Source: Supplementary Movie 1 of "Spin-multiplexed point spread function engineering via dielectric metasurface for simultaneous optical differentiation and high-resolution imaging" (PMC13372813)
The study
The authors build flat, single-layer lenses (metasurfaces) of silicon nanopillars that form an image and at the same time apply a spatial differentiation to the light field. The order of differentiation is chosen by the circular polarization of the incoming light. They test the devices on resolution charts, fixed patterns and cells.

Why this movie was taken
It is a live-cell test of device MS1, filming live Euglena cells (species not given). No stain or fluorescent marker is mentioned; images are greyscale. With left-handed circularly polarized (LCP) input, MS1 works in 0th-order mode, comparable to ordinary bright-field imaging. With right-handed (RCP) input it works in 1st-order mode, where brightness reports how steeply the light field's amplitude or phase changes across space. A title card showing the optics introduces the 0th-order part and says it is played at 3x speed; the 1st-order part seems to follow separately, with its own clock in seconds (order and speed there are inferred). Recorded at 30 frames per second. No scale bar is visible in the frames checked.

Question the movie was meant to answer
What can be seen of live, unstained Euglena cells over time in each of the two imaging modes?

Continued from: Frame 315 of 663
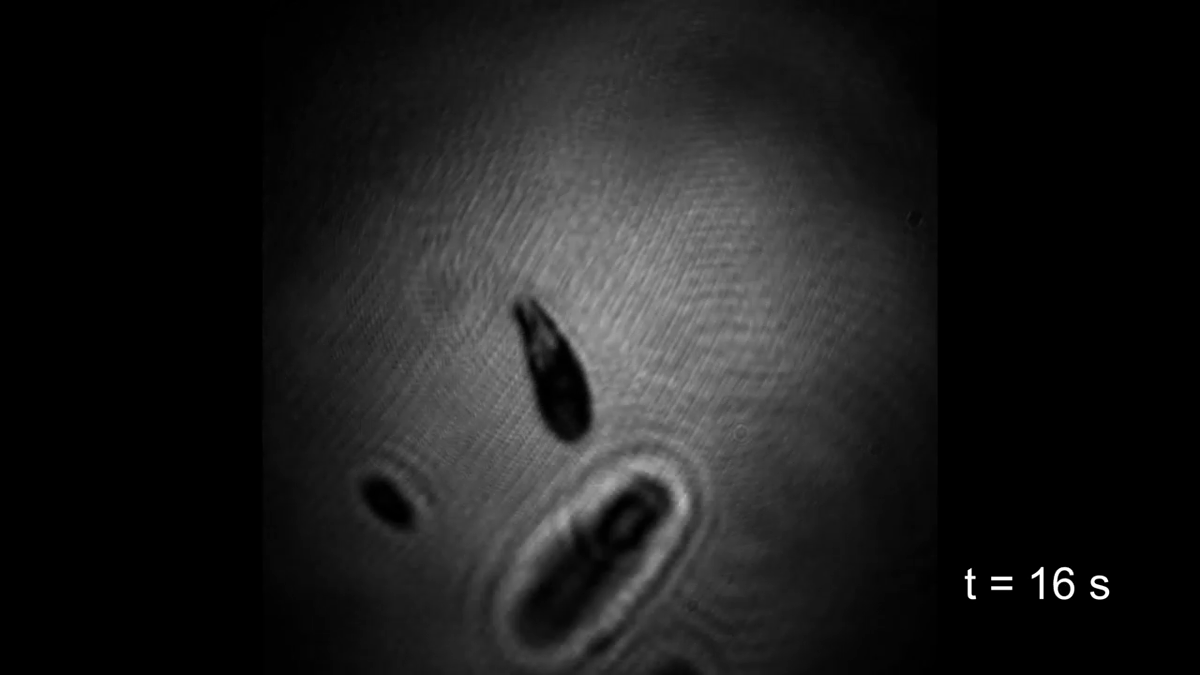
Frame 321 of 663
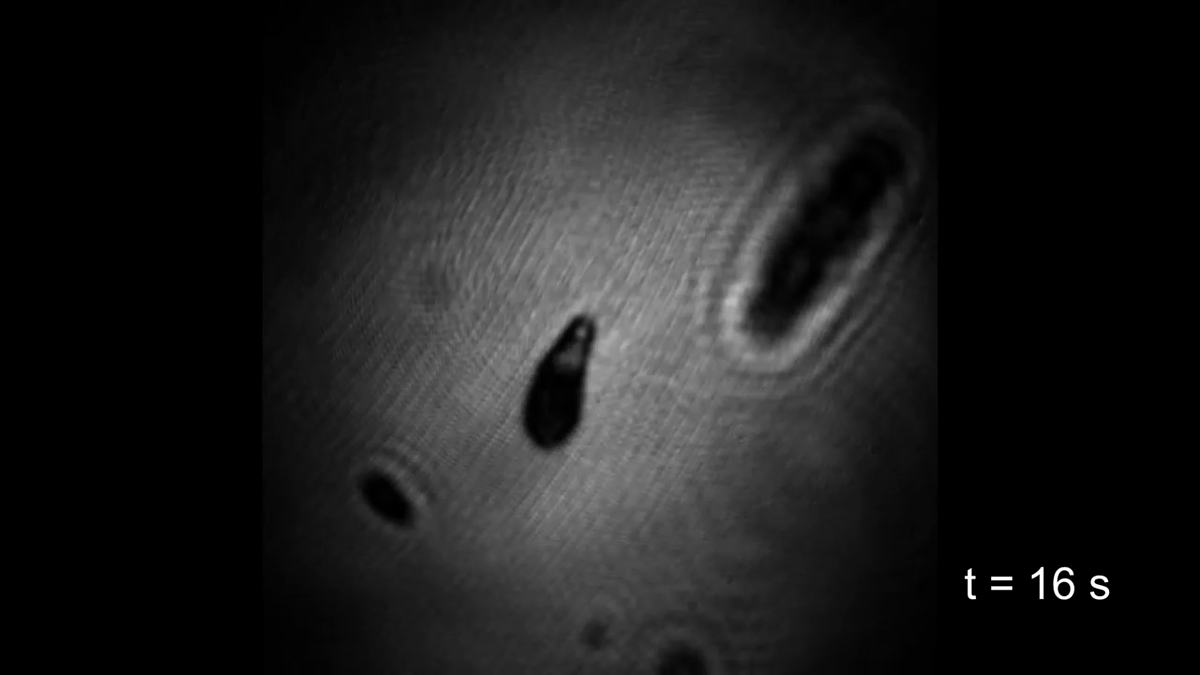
The large Euglena swims straight past the in-focus cell, led by the end that emerged from its turn. It covers about 1.6 of its apparent lengths in 0.6 s in nearly even steps while keeping almost the same heading and an extended shape. This sustained, directed run strengthens the case for flagellar propulsion and is faster than the roughly one body length per second typical of *Euglena gracilis* (PMC11588070), so this could be another species or an unusually fast swimmer. The changing pattern of pale and dark patches probably reflects rolling, though defocus also contributes.

As the swimmer passes, the in-focus cell swings by about 40°: its broad end shifts slightly away from the swimmer's path and its pale tip moves further toward it. The cell also shortens and thickens slightly. This swing continues, faster, a turn in the same sense that it had begun before the swimmer came alongside. Displaced fluid or contact could therefore have sped the turn up but did not start it by a close pass. Its own flagellum or pellicle could account for all of it, as it reoriented earlier without a visible neighbour. The smaller, more distant oval cell barely moves, arguing against field-wide flow.

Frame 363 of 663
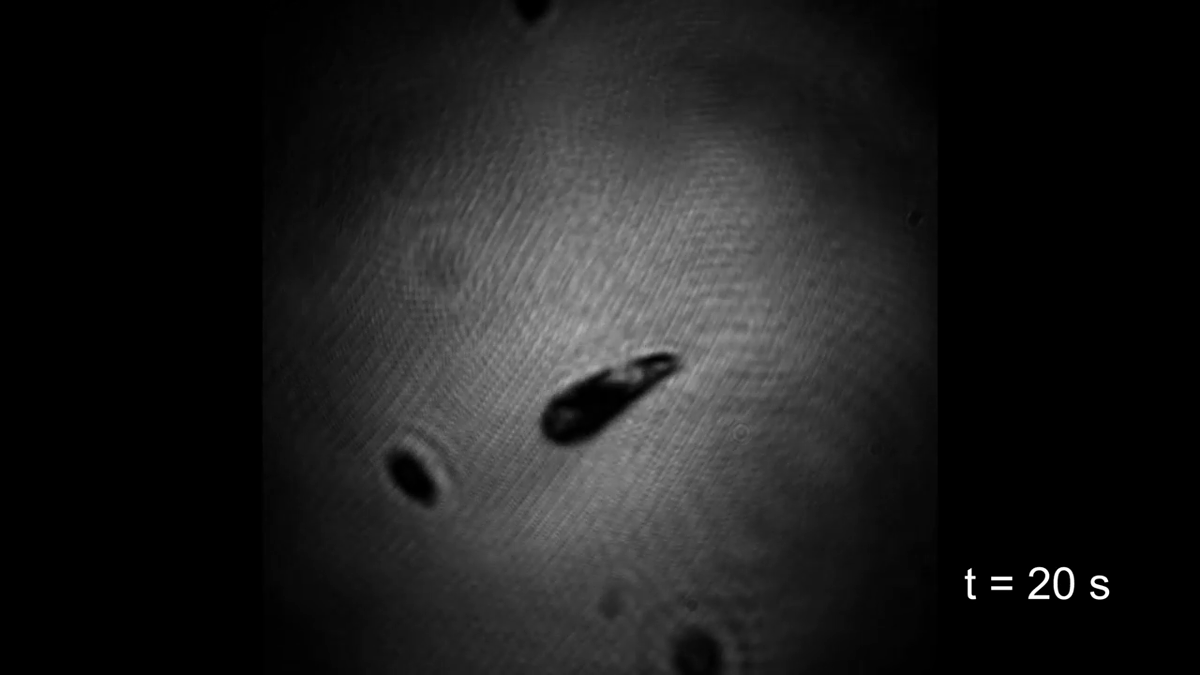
The larger Euglena reorients by swinging and then bending instead of rounding up. Its pale end swings through a further 60° by 17 s, curls to one side by about 19 s, then swings back and straightens into a slimmer, longer body by 20 s, while the broad end moves much less. The swimmer has gone from view by 17 s, yet the in-focus cell turns another 30° or so afterwards. At this scale viscosity stops a cell almost at once when a push ends, so at least that last part of the swing, and the later bend and reversal, are probably self-driven. Uneven pellicle sliding between its two flanks probably produces the curve, and an unresolved flagellum could help swing the tip. No full contraction appears, which weakens the loose rounding rhythm. The tip looks forked for about 1 s, probably because refraction marks both edges of its clear interior.

The smaller oval cell holds its shape and shifts by roughly half its length, with several out-of-focus bodies moving a similar way. Slow shared drift is plausible here and could explain the larger cell's slight displacement, though not its turning or bending.

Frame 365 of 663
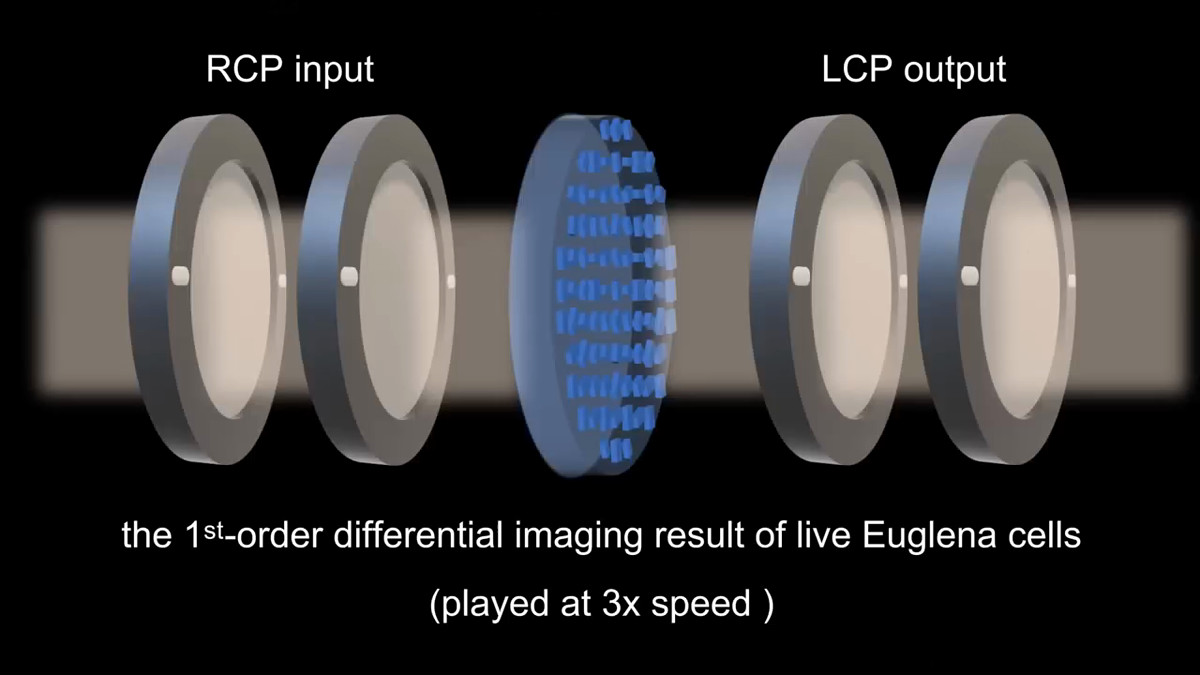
The Euglena cells drop out of view as the movie cuts from the live clip to a second title card, so their behaviour after 20 s is unknown. The in-focus cell was last seen stretched out after bending, so the cut, not the cell, ends the sequence. That clip showed metaboly, bending in place and one directed swim, but left the cell's polarity, flagellum and internal layout unresolved.

The card announces 1st-order imaging with RCP input, also at 3x speed. Dense chloroplast and paramylon regions, which looked nearly opaque, should now be dark where uniform and bright at their borders. The pale end, with little absorption but a refracting margin, may show up more clearly. A flagellum could still be too thin or too fast to see. The next clip may show other cells or another time, so any difference in behaviour should not be credited to the polarization switch.

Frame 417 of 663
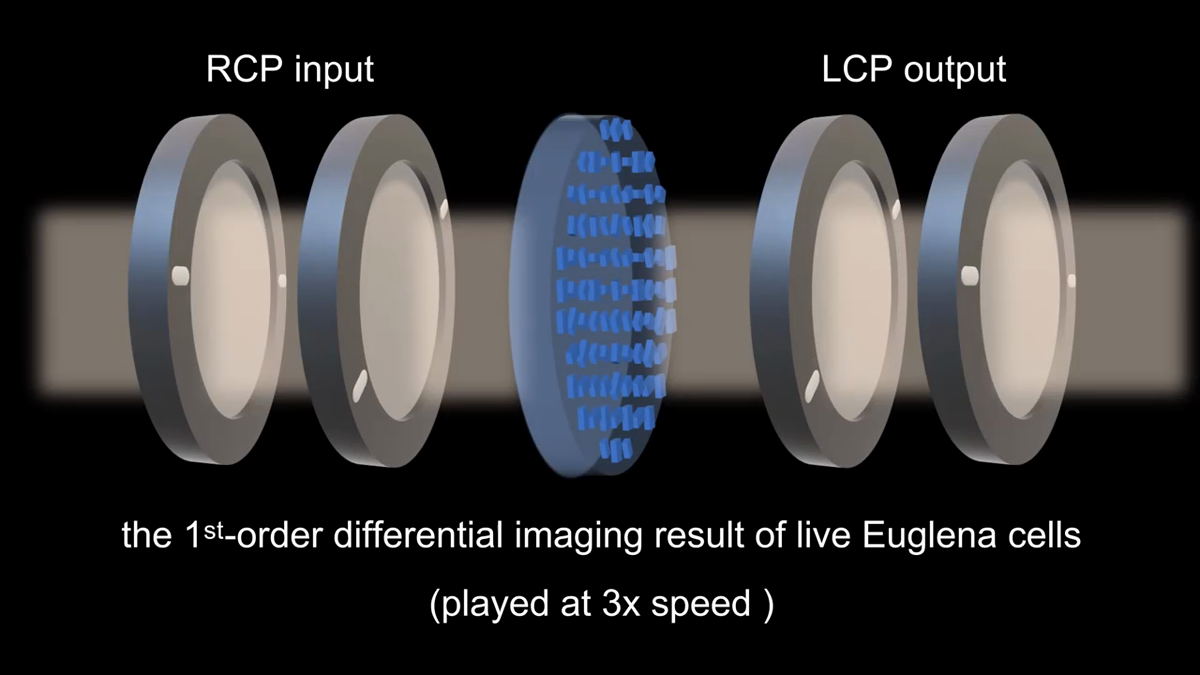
The Euglena cells are still out of view, so this interval adds nothing about their movement or shape. The title card only turns the inner element on each side of the metasurface, this time to set RCP input.

The change of handedness itself should mean little to the cells. RCP light, like LCP, has no preferred transverse axis for the dichroic photoreceptor to read. In other work, stacked chloroplast membranes absorb the two handednesses slightly differently, but the effect is far too small to remake a cell's appearance. Any new contrast in the next clip should therefore come mainly from the metasurface's differentiation.

One useful test will be whether oblique surface striations appear and change pitch as a cell rounds up, which would support pellicle sliding directly. In *Euglena gracilis*, neighbouring strips are only about 0.3 micrometre apart in fixed cells (PMC11806349), so they will probably stay unresolved, leaving the outline as the main evidence.

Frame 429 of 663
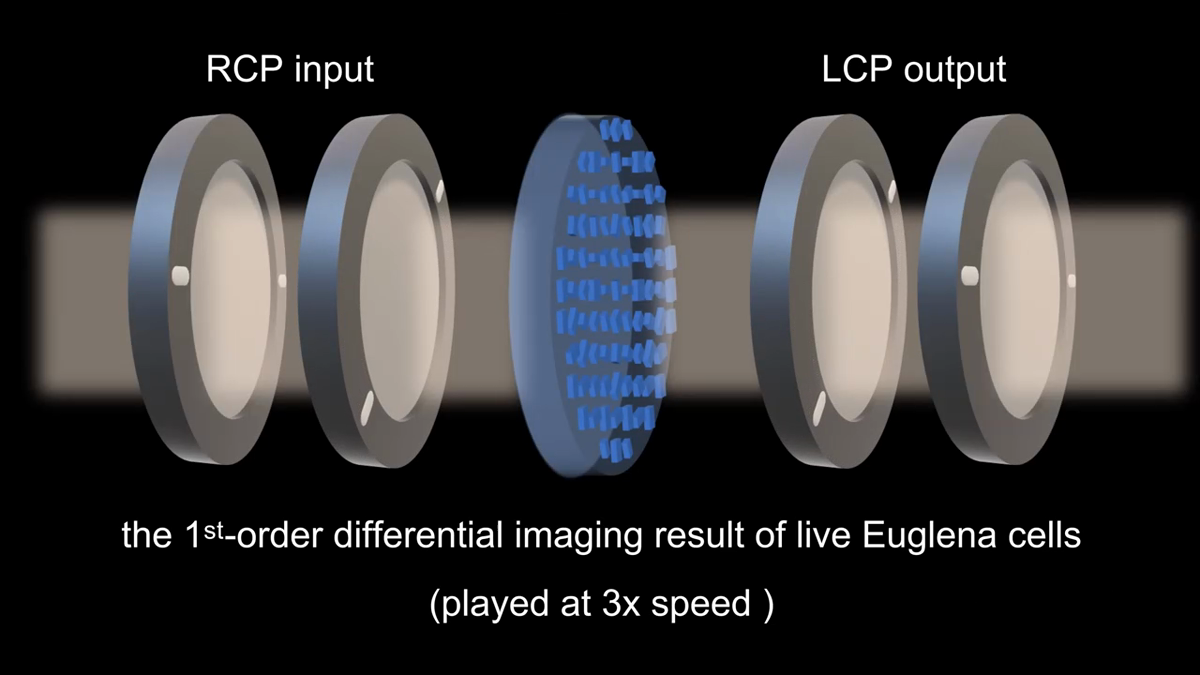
The Euglena cells are still out of view, so this interval reveals nothing new about their movement, shape or health. The title card's inner elements only turn a little further as the RCP setting is shown.

A cell's own shape changes should affect how the coming clip is read. When a Euglena rounds up at roughly constant volume, its body thickens and its flanks steepen, so light delay should change more sharply near its margin. The 1st-order signal there could therefore change during metaboly with no change in pigment, paramylon or pellicle composition. Rolling or drifting out of focus could also alter it. An edge that brightens or fades should be read as contraction only if the outline shortens and widens at the same time.

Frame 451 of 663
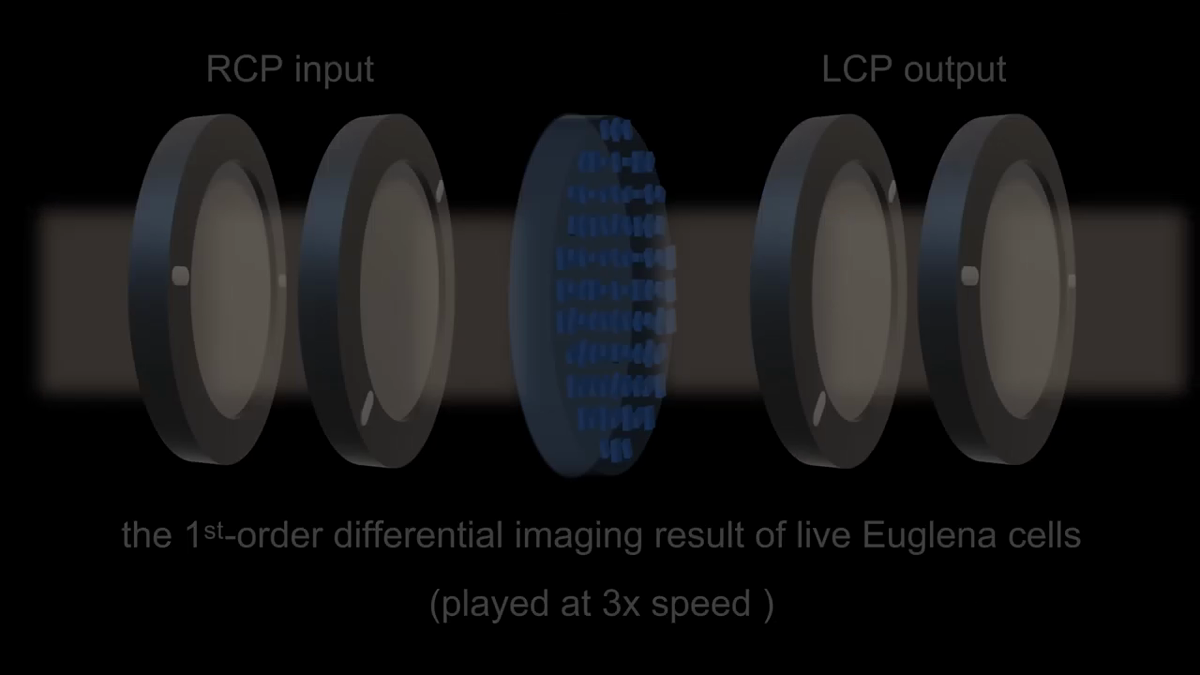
The Euglena cells are still out of view, so nothing new can be said about their movement, shape or health. The title card's optics have stopped turning and the card is fading toward black, which is an edit and not a light-off stimulus.

One open question carries into the next clip: why one cell squirmed in place while another swam. In other work, *Euglena gracilis* swims by flagellum in open water but switches to metaboly when tightly confined, where the same shape changes let it crawl. Strong light or other stress can also favour rounding. The squirming cell might therefore have been trapped near a surface while the swimmer had free depth around it, but the first clip did not show the chamber walls. If cells in the next clip also squirm with little net travel, shared confinement or stress becomes more likely. A mix of swimmers and squirmers would point to differences between cells or their depths.

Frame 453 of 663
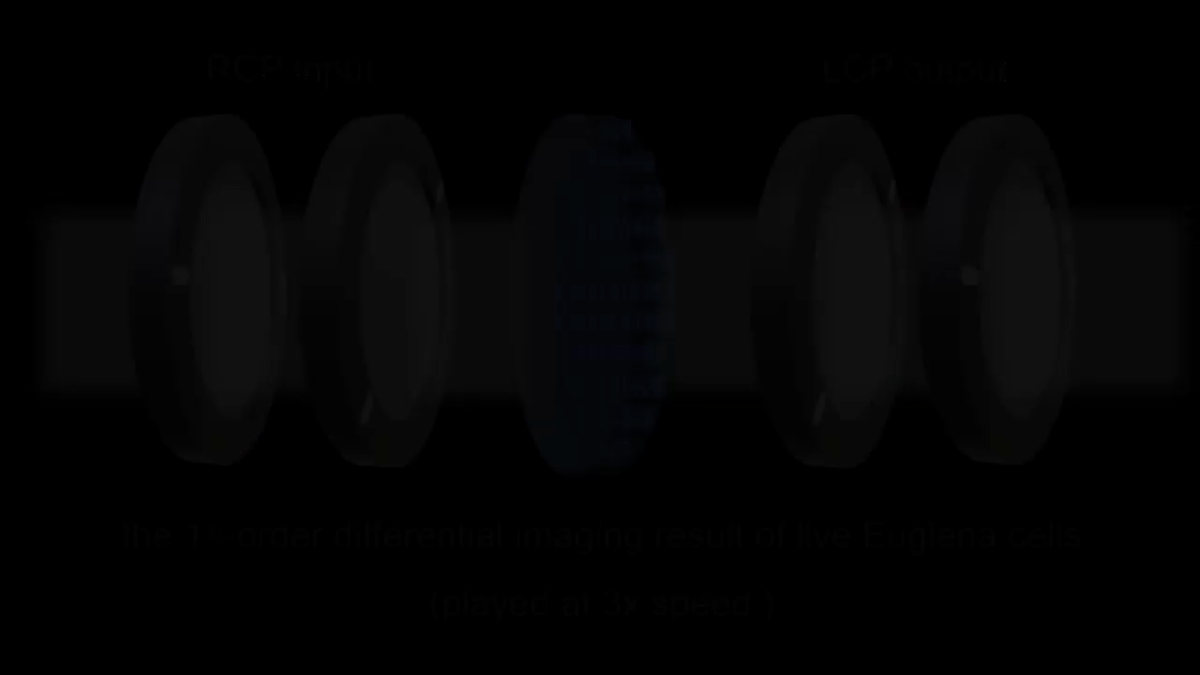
The Euglena cells are still out of view, so this interval adds nothing about their swimming, shape or health. The title card only completes its fade almost to black, an edit and not a change in the cells' light.

A cell's orientation could also affect how the coming clip is read. If the differentiation acts mainly along one direction, which the card does not say, margins running along that direction would look weak. A bending or turning Euglena could then seem to lose part of its outline while its pellicle stays intact. If it acts equally in all directions, the margin should stay traceable as the cell turns. A gap that stays at the same orientation in the field while the cell rotates would point to the optics, whereas one that travels with the body would more likely reflect the cell's own structure.

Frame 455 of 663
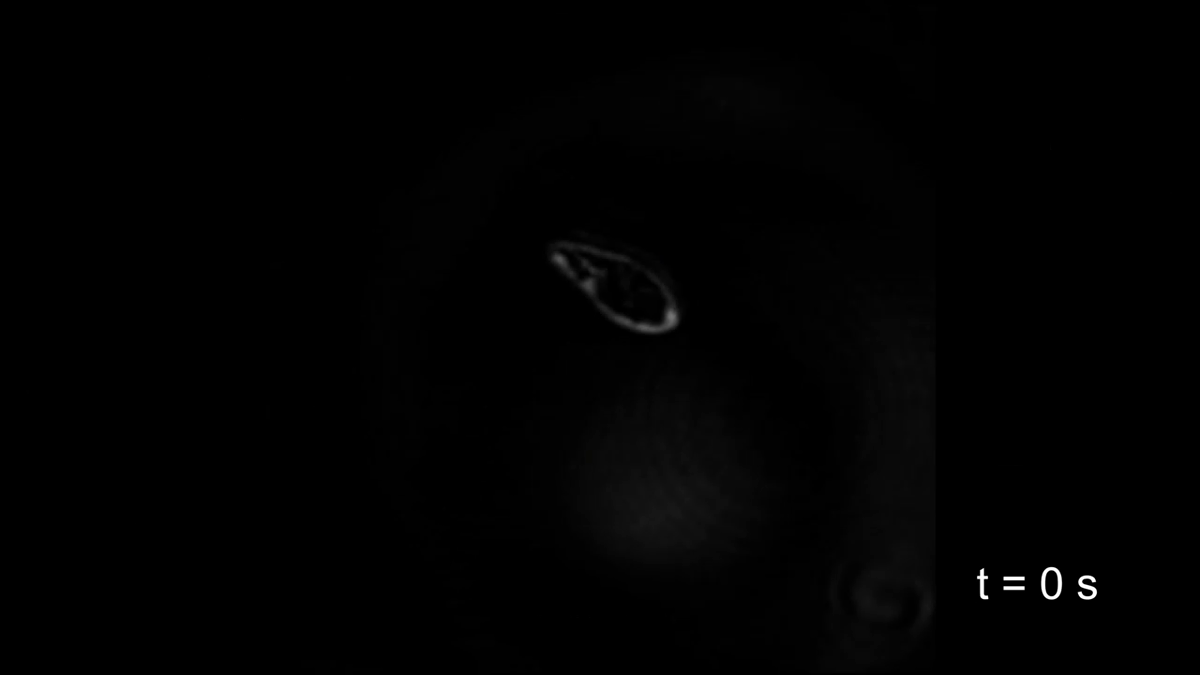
A Euglena is back in view at the start of the 1st-order clip, extended into a teardrop with one broad, rounded end and one narrow end. Its margin is traceable almost all the way around, because light delay and absorption change sharply where the pellicle-bound body meets the medium. With the flanks and both ends all showing, strongly one-directional differentiation is less likely.

The broad part is mostly dark inside, fitting densely packed chloroplasts and paramylon, since both uniform and nearly opaque regions should give little signal. Short bright edges cross the body toward the narrow end, probably where that mass meets clearer cytoplasm, though a reservoir or individual granules could also produce them. No flagellum is resolved, so which end is anterior remains open.

The layout recalls the first clip's cell, but its identity cannot be confirmed. A faint ringed body farther off may be another cell out of focus. At t = 0 s, this view shows shape, not movement.

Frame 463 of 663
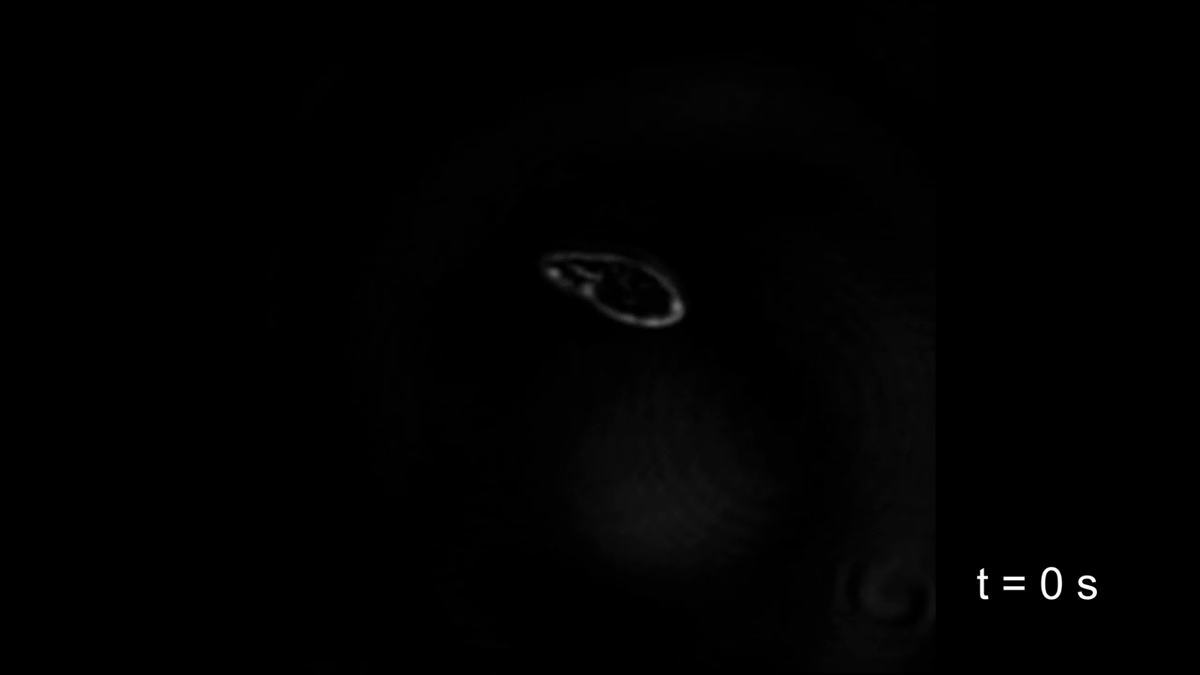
The Euglena rocks back and forth almost in place: its body swings by about 10°, partly returns, then swings again, all before the clock reaches 1 s. Its two ends move opposite ways around a nearly fixed middle, while length and teardrop shape barely change. Such quick, reversible turning without rounding argues against a metaboly cycle. The beat of an unresolved flagellum on a body held back by a nearby surface is a likely cause, although the sampling could miss faster wobble. The faint ringed body does not swing with it, so stage rotation or shared flow is unlikely.

The bright waist spot and the short edges near the narrow end turn with the body, as expected if they mark real cell structures, probably the border between packed organelles and clearer cytoplasm. They stay on the same side, giving no sign of a full roll. The margin remains almost closed, though this small swing is a weak test of directional differentiation.

